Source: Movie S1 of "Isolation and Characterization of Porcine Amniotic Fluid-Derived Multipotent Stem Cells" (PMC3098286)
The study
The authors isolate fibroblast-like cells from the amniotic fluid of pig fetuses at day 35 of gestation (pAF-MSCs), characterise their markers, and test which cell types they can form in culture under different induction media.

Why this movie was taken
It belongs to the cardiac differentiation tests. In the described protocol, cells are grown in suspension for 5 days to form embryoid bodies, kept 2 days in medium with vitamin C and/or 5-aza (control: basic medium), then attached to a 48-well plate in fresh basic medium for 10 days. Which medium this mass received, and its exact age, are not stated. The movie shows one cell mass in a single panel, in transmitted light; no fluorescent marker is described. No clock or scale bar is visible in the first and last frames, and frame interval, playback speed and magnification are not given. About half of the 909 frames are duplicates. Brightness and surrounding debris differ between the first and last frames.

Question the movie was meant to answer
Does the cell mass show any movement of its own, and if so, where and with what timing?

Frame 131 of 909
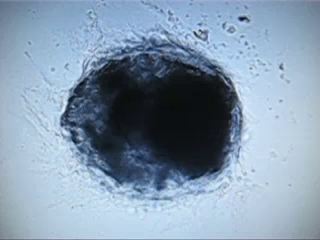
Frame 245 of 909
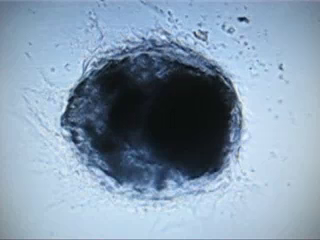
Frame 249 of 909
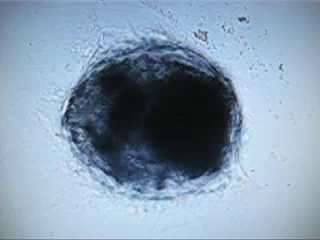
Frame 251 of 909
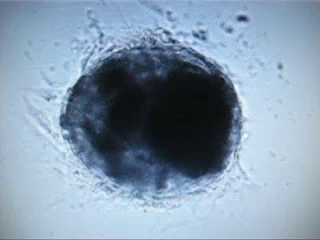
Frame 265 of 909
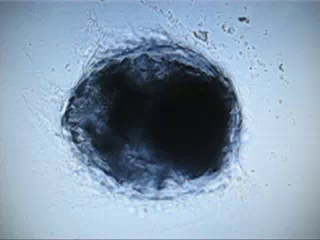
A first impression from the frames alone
Reversible flicker shared by mass and debris: the source is untested. Seen: capsule strands, flank tissue and distant particles sharpen and blur together about fifty times, while the outline and core hold position. Established: cells shortening in a rim cannot directly refocus debris they do not touch. Inference: vibration, hand focusing or camera autofocus is the likeliest cause. A less likely alternative is that the mass pulls on a shared cell or matrix sheet and tilts the particles on it. These ideas predict different spatial patterns. An imaging cause should refocus the field uniformly or along a simple tilt, whereas a beating source should give a change that decays with distance from the mass. If the flicker is optical, the movie gives little support for beating, which is what it was meant to test.

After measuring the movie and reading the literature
"Beating" movie mostly shows whole-picture focus wobble
In one movie labelled as a fast-beating pig stem-cell mass, the flicker is shared by the mass and the debris around it, and in 70 of 83 large changes the picture on both far sides shifts the same way, so most of the flicker looks like the microscope picture moving and refocusing, and this movie alone does not show that the mass beats.

What cannot be tested comes first. There is no record of stage or focus, no bead on bare plastic, no calcium signal and no still control mass. The cause below is inferred, for one mass in one movie. One proposed test also came out against a purely optical cause: relative particle amplitude falls with distance (rho -0.63, n=26), although it changes as strongly from left to right, as a tilt would give.

A beating clump should move by its own shortening. The source paper offers Movie S1 as the fast beating mass, 90-110 beats per minute. The first reader noticed that debris flickers with it. That is confirmed: 25 of 26 outside patches change with no delay relative to the mass, and debris alone predicts the leading change in the mass with R2 0.98. A fast pull through a shared sheet could do the same, so sharing alone does not name the cause.

Direction is more telling. A central pull should move the two sides inward, in opposite directions. In 70 of 83 large steps the far left and far right moved the same way; in two simulated pulls this happened in 0-3 of 83. The picture as a whole is shifting. The extreme state also resembles the state in which the file opens, before a slow ramp of focus and brightness. Intervals are irregular, and the small peak near 1.8 Hz is no larger than random wandering gives (p 0.26 in debris, 0.12 in the mass). These rates assume 30 fps playback.

Does the mass also beat a little? The two rims moved opposite ways in 81 of 83 steps, the left by more than the field. Defocus of a round edge might do that, but I did not test it. After removing what the debris predicts, no rhythm near the stated rate remains, while an added 0.22 px rim pulse was found clearly. Irregular beats, or beats tied to the picture shifts, remain possible. At middle thresholds the flicker count, 77-115 per minute, brackets the stated rate.

The two other movies also share appearance changes with their background, weakly in S2 (28 of 49 patches at zero lag), and the sideways shift is mixed in S3. I do not judge their beating.

The cardiac figures and Methods give no motion trace, recording settings or background control. Related human cells failed to contract or beat rarely. The flicker is most likely an imaging artefact. This does not refute the authors' counts of beating masses; it makes this movie weak evidence for them.

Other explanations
1. The mass contracts and pulls or tilts a shared sheet: about 5%. For: opposed rims 81 of 83, amplitude falling with distance, correlated outside dilation. Against: common far-field direction 70 of 83, simulated pulls 0-3 of 83. Only two in-plane pull shapes were simulated; a tilt pull was not.
2. The mass contracts a little in addition to the artefact: about 15%, can co-exist with the best reading. For: opposed rims. Against: no residual rhythm near 1.65 Hz, where a 0.22 px pulse was recovered. Untested: irregular beats, beats locked to field events, other rates, motion inside the opaque core.
3. Exposure or compression alone: about 5%. For: brightness correlates with focus state, r -0.78, though its sd is only 0.29 grey levels. Against: particles change between dark and pale and the field translates.
4. Medium or plate being shaken: included in the artefact class. Vibration, hand focus and autofocus cannot be separated.

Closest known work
Nearest opened: PMC3098286 (source), the same movie read as beating. What is left is only that its visible flicker is shared with the background.
PMC6349909 (opened by passage): differentiated human amniotic fluid cells expressed cardiac proteins but did not contract; different species and protocol.
PMC6089907 (opened by passage): rare beating foci in human amniotic cells, so beating is possible.
PMC3546995 (opened by passage): 5-azacytidine raised cardiac genes without contractile cells, in ESC-derived progenitors.
PMC3984432 (opened by passage) and PMC10643565 (opened by passage): ways to measure beating from video or several focal planes; neither treats this movie.
PMC5435315 (abstract only): contracting cells after reprogramming of amniotic cells.
No reanalysis of this movie in 6 searches, a limited search.

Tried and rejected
- Comparing 23% of power at 4-6.2 Hz with 4% at 1.4-1.95 Hz: dropped, because the bands differ in width; per Hz the densities are 0.78 and 0.54 of the mean.
- Zero lag and debris prediction as proof of optics: dropped, since fast pulling would give both.
- Event rate: varies with threshold, and some thresholds bracket the paper's rate.
- Amplitude vs distance as the deciding test: it came out against a uniform field, with confounds.
- Outline area: 89% explained by debris state, but that fit under-predicts the opening ramp by about 130-350 px of 13,000.
- Phase correlation failed; replaced by a gradient fit that recovered a 1 px shift.
- S2 and S3 rhythm: interval CV 0.72-0.82 and 0.33. No injection test was made there, so their beating is not judged.

